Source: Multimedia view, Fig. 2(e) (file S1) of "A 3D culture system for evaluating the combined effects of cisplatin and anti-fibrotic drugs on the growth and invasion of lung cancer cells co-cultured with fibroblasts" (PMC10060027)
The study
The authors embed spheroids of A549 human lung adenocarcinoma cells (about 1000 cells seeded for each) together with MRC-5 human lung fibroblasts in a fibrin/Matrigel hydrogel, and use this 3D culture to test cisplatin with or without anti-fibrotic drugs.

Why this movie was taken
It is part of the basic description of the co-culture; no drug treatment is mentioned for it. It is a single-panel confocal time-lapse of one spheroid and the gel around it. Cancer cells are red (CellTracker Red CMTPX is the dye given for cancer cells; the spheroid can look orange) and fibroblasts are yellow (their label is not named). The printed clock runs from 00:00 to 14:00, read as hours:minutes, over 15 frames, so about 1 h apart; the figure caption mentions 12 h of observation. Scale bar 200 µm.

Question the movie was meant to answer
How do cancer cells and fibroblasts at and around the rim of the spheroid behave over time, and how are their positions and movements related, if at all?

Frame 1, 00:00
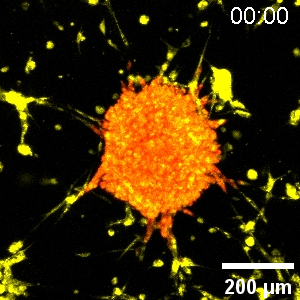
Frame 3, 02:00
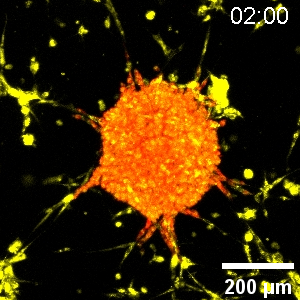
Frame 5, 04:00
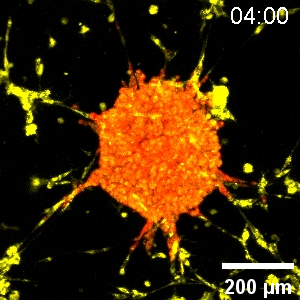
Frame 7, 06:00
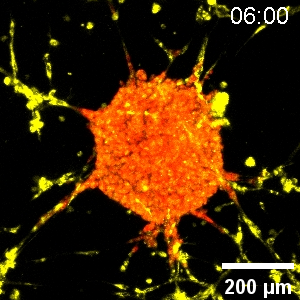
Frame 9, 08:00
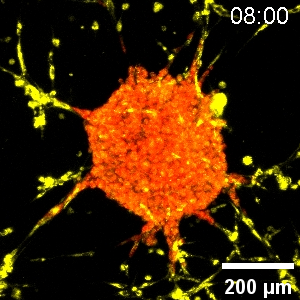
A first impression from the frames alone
The round spheroid becomes polygonal, with corners at fibroblast-linked strands. Seen: the outline is close to round at 00:00. From about 06:00 the left flank shows corners at the bridge and at the lower-left strand root, the upper-left rim next to the bridge becomes smooth and concave, and small spikes there vanish. Established: a cohesive tissue with surface tension, pulled at a few anchors, forms arcs between them. Inference: the outline could report where fibroblast-linked strands pull, and tension along the arcs could suppress small spikes. Differential spreading could give a similar shape.

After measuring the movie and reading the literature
Already angular tumour ball gains local corners
The tumour ball was already angular when filming began; at the one rim site where a blunt edge met a fibroblast bundle a new corner formed, other corners sharpened while the ball grew, and whether fibroblasts pulled these corners out was not tested.

The tests that would show pulling (cutting a strand, blocking myosin, inert beads, a fibroblast-free movie) are not available, and everything here is one spheroid. The first reader saw a round ball turn polygonal with corners at fibroblast strands. That is partly right.

The ball was not round at 00:00. With strands trimmed, circularity was 0.916 at the start and 0.898 at the end, and deviation from a circle did not grow (7.1% to 6.5%); a noisy synthetic circle scored 0.972. Polygon-scale modes were flat. The lower-left corner is in the paper's own 00:00 panel. In the reader's favour, at a finer 28 um scale the rim does become more angular: sharp windows rise from 3 to 11 of 18, though protrusions contribute.

Three of three measured strand-root corners end sharper at the main setting, but only the bridge corner was blunt at first. It went from 162 to about 91 degrees by 05:00, then reopened to 120, so earlier than stated and not lasting at full sharpness. Two strands with red tips became one red cone.

The arcs do not follow one rule. Two of five end concave, one of them only after 12:00; one loses its early concavity; one stays flat; one stays convex. Small spikes vanish clearly on the upper-left arc, yet protrusions rise at the top and bottom right.

Yellow signal lies outside outline bumps after the first hours (r about 0.25-0.43, some settings not significant). Initial fibroblast positions do not predict final bumps or growth.

Yellow objects move towards the ball by about 12%, and the 15 small round ones alone give the same value. This suggests that the gel itself contracts, as the paper reports for these fibroblasts. But the bridge bundle is not special: 9 of 38 other tracks exceed the general inward field by as much or more. I had read its motion as extra hauling and have dropped that.

Local pulling on top of growth remains slightly preferred (0.45) over cancer cells filling fibroblast-made tracks (0.40); this movie cannot decide. Surface-tension arcs that suppress spikes are unlikely as a general rule (0.10).

The paper already plots irregular outlines with fibroblasts and round ones without, at 72 h, and contractile fibroblasts that deform breast spheroids are published. What is left as new is the hourly course of one corner, a small case of a known kind.

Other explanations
1. Invasion along fibroblast tracks plus uneven growth, no tension needed: about 0.40. For: two red-tipped strands become one filled cone; area grows about 34%; the paper's own reading is fibroblast-led invasion; sharp windows include new protrusions at the top. Against: does not by itself explain the gel's inward movement, though that may be separate. The movie cannot separate this from pulling.
2. Surface-tension arcs between anchors, with spikes suppressed (the first reader's strong form): about 0.10. For: 2 of 5 arcs end concave and one loses its spikes. Against: 3 of 5 do not stay concave; spikes rise at the top and bottom right.
3. Imaging artefact (projection, threshold, bleaching, drift): about 0.05 for the bridge corner, seen by eye and at four settings; higher for small spike counts and late arcs, because brightness falls in frames 11-15.

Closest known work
Nearest: PMC10060027 (opened; source): irregular outline needs fibroblasts and falls with nintedanib. Left as new: only the hourly course of one bridge corner.
PMC10805323 (opened, passages): fibroblast contact and contractility needed for budding of mammary organoids and MCF7-ras spheroids, which stay round without contact. Same: contractile fibroblasts deform an epithelial mass. Differs: fibroblasts constrict as loops; days; other cells.
PMC8375131 (opened, passages): fibroblast-led collective invasion from breast spheroids; cites fibroblasts pulling cells by E-/N-cadherin contacts. No outline mechanics.
PMC11078555 (opened, passages): tissue surface tension smooths spheroid edges, traction aids escape. No fibroblasts.
PMC11069407 (opened, passages): gel contracts toward spheroids through surface tension; a rival source of inward gel movement. Glioma, collagen.
PMC3350529 (opened, passages): tensile chords between anchors set tissue curvature. Bone cells, rigid scaffold.
PMC4116160 (abstract opening only): fibroblast/A549 mixed spheroids and fibroblast integrin.

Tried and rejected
Round-to-polygon at coarse scale: rejected with circle and polygon controls. Finer scale: angularity rises, but protrusions contribute. Clump hauled in faster than its surroundings: suggested by one track's x residual of 12 px, dropped after the ranking test (9 of 38 others as large). Inward motion merely from crawling cells: weakened, because small round objects give the same value. Initial fibroblast position predicting final corners: failed. Arc-tension rule: 2 of 5 arcs. Spike suppression as a rule: failed. First yellow-outline correlation could include green from orange strands; repeated with strictly yellow pixels and without the big clump's sector, and it weakened. Fixed-sector radii late in the movie: unreliable because the ball drifts.

